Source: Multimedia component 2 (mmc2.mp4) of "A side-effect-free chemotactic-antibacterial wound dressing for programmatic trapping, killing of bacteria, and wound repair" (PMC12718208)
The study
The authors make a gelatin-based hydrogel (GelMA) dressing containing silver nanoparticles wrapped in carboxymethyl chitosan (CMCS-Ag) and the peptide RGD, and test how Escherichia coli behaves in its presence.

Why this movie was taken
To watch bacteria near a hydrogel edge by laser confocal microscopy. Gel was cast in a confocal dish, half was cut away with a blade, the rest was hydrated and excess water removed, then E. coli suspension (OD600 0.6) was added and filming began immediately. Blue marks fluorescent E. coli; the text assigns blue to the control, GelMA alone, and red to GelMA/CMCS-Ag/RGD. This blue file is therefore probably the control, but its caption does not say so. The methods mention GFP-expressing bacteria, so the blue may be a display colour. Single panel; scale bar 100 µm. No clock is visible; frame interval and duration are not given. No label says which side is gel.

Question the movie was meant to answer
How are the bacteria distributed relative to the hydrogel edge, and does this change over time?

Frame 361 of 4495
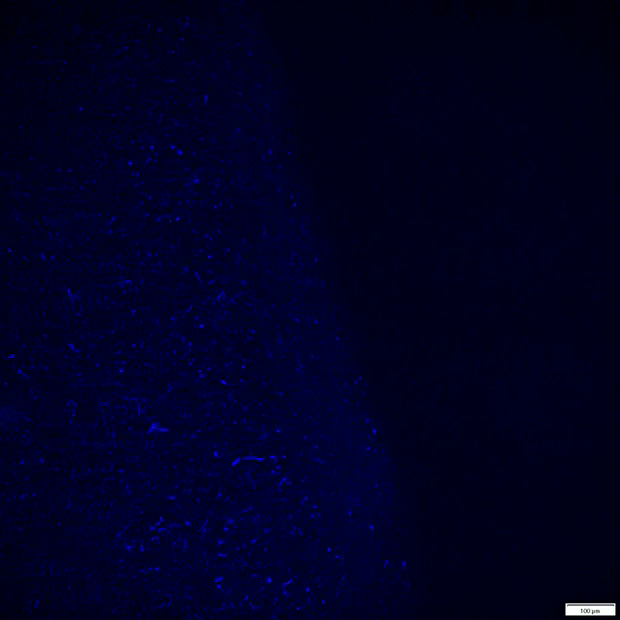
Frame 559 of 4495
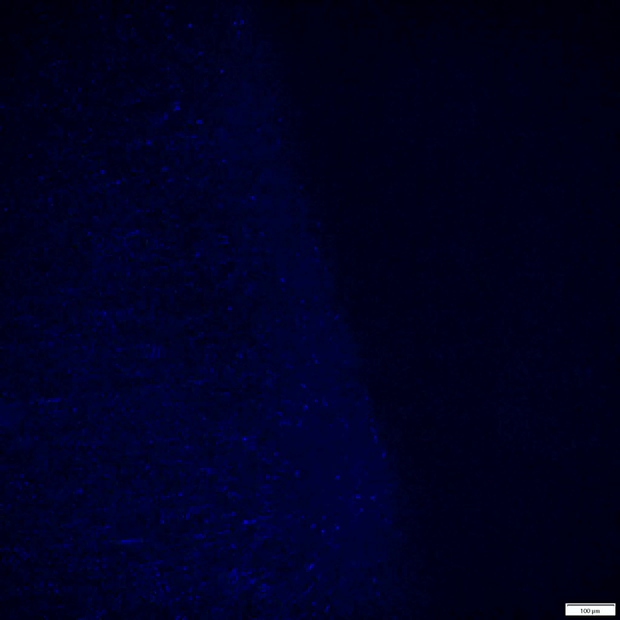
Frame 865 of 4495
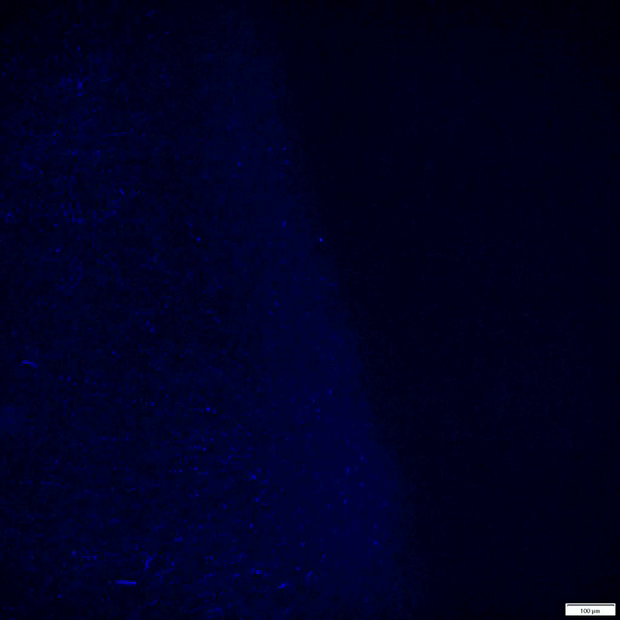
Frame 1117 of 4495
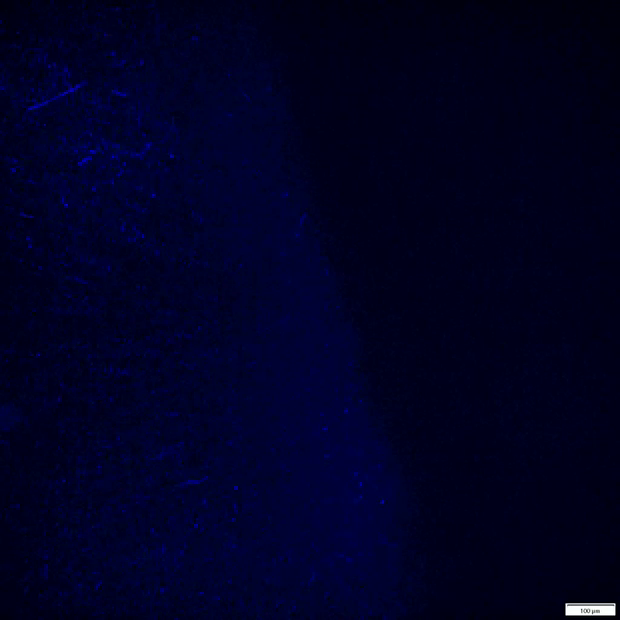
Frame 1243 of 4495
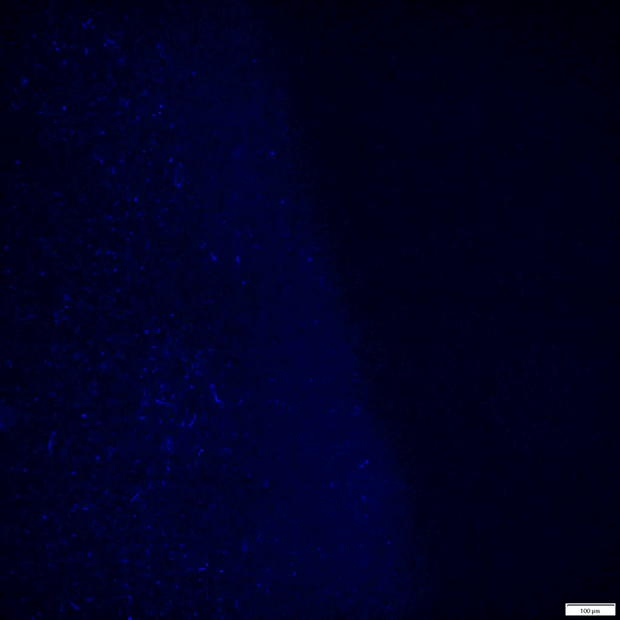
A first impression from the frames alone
A diffuse fluorescent zone grows at the gel face while resolved bacteria there disappear. In the frames, a smooth glow lines the face, widening from about 200 µm at frame 559 to 350–370 µm at the end. Its level above the dark side about doubles from frame 1. Resolved E. coli become scarce inside it and no dense layer of resolved cells forms. Flow keeps delivering cells into a decelerating zone, so accumulation above or below focus is the leading inference. Fluorescence leaking from damaged cells, trapped fluorescent debris, or scatter at the gel could give the same picture. If this is the GelMA-only control, accumulation without an active ingredient matters for any claim of attraction by the dressing.

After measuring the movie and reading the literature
Growing haze at gel edge, cause untested
In the single movie of plain gel, a haze beside the gel brightens and widens while sharply visible bacteria vanish there; the likeliest source is bacteria gathering out of focus after drifting to the gel, but depth was never imaged and the second movie shows a similar drift without a haze.

The observation stands; its cause is untested. In the one GelMA movie, gel brightness stays constant while the excess at the face rises from 14 to 31 grey levels and the haze widens from about 150 to 357 µm. Resolved bacteria beside the face fall from 26 to 1.8 per 10^4 px, and far away from 50 to 8. Spot size is steady, so gross defocus is unlikely.

The first reader inferred that flow delivers cells which accumulate out of focus. Part of this is seen. Beside the lower face 79 of 90 late tracks, 131 of 154 middle tracks and 180 of 274 early tracks move gelward; after frame 1120 they converge in both image axes, where the haze is brightest. Converging tracks with no in-focus pile suggest that cells leave the plane, but no depth was recorded.

Several results speak against a simple flow account. The red dressing movie also drifts and converges on its gel (336 of 381, 268 of 342, 273 of 340 tracks gelward) without making a haze. In the blue movie convergence is not resolved early, when the haze already grows, or along the upper face, where haze also lies; far tracks show no net gelward motion (809 of 1587). Near tracks dim only slightly more often than far ones. In-focus cells would supply about 20-65% of the added light. Flow may be necessary; it is not shown to be sufficient.

The dark gel favours particles over a small soluble protein, since light 80 µm inside rises only 3 levels, but gel permeability is unknown. Cells out of focus remain the best single reading at about even odds. Leaked protein, debris, and attraction to or growth on GelMA are open, because no z-stack, stain, supernatant or bead control exists.

The paper pictures the haze in Fig. 3L and plots a GelMA 'migration distance' in Fig. 3M, but describes neither the haze nor the drift. Enrichment of E. coli outside an excluding gel is known (PMC4753426), as is flow-driven gathering at a droplet edge (PMC11922317). What remains new is one example at a GelMA face. It is a caution: fluorescence gathers at the control gel too, so gathering alone does not show attraction by the dressing. With one movie per arm, no claim about the difference between arms is made.

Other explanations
1. Fluorescent protein leaked from damaged cells (0.18). For: smooth look, early growth before resolved convergence, falling cell counts everywhere, and upper-face glow. Against: the gel beyond 200 µm stays flat and 80 µm inside gains only 3.1 levels against 31, whereas a small protein should enter hydrated gelatin (established knowledge; permeability not measured here). Total signal rises 28%, but brightening by release is not excluded.
2. Trapped fluorescent debris or small aggregates (0.1). Fits flow and gel exclusion as well as cells do; cannot be separated without stain.
3. Cells attracted to, or growing on, GelMA as the main cause (0.12). For: the paper says GelMA is a nutrient source that promotes growth. Against: tracks give no sign of a separate directed swimming component, but motility was not separated from flow.
4. Optical effects (scatter, sloping face, gel autofluorescence, gain) (0.07). Against: gel level constant. Gel-side light at 40 µm grew out of proportion (1.6/14.3 to 12.0/31.2), so fixed blur fails, but a changing slope or thickness is open.
5. Focus drift (0.03). Against: spot area unchanged; spot height falls 13-22%, so a small drift is not ruled out.

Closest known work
PMC4753426 (opened), nearest: swelling superabsorbent beads exclude E. coli and concentrate them in the remaining water. Same: a gel that excludes bacteria can enrich them without attraction. Different: another polymer, bulk recovery, no imaging of a layer; swelling-driven flow is not shown here. 
PMC11922317 (opened): evaporation-driven flow concentrates cells at a droplet edge on agar. Same: transport gathers bacteria at a boundary. Different: no submerged gel face.
PMC7404113 (opened): review of particle exclusion zones at hydrophilic surfaces, with diffusiophoresis and convection discussed. Same: non-biological long-range redistribution near such surfaces. Different: beads are repelled; here fluorescence gathers.
Left as new: only the description of a widening haze with loss of resolved cells at a plain GelMA face, in one movie.

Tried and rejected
Rejected: gain or display drift; gross focus drift. Withdrawn from the first draft: that flow in both arms explains the glow (the red arm converges without one); that track dimming is good evidence of exit from focus (60% vs 51%); that convergence holds along the whole face or from the start. Inconclusive: haze texture motion (peak at zero shift in glow and gel). Checks returned nothing. A fixed-threshold width fails early because the level is not reached. Searches found no report of this exact layer, within open titles and abstracts.

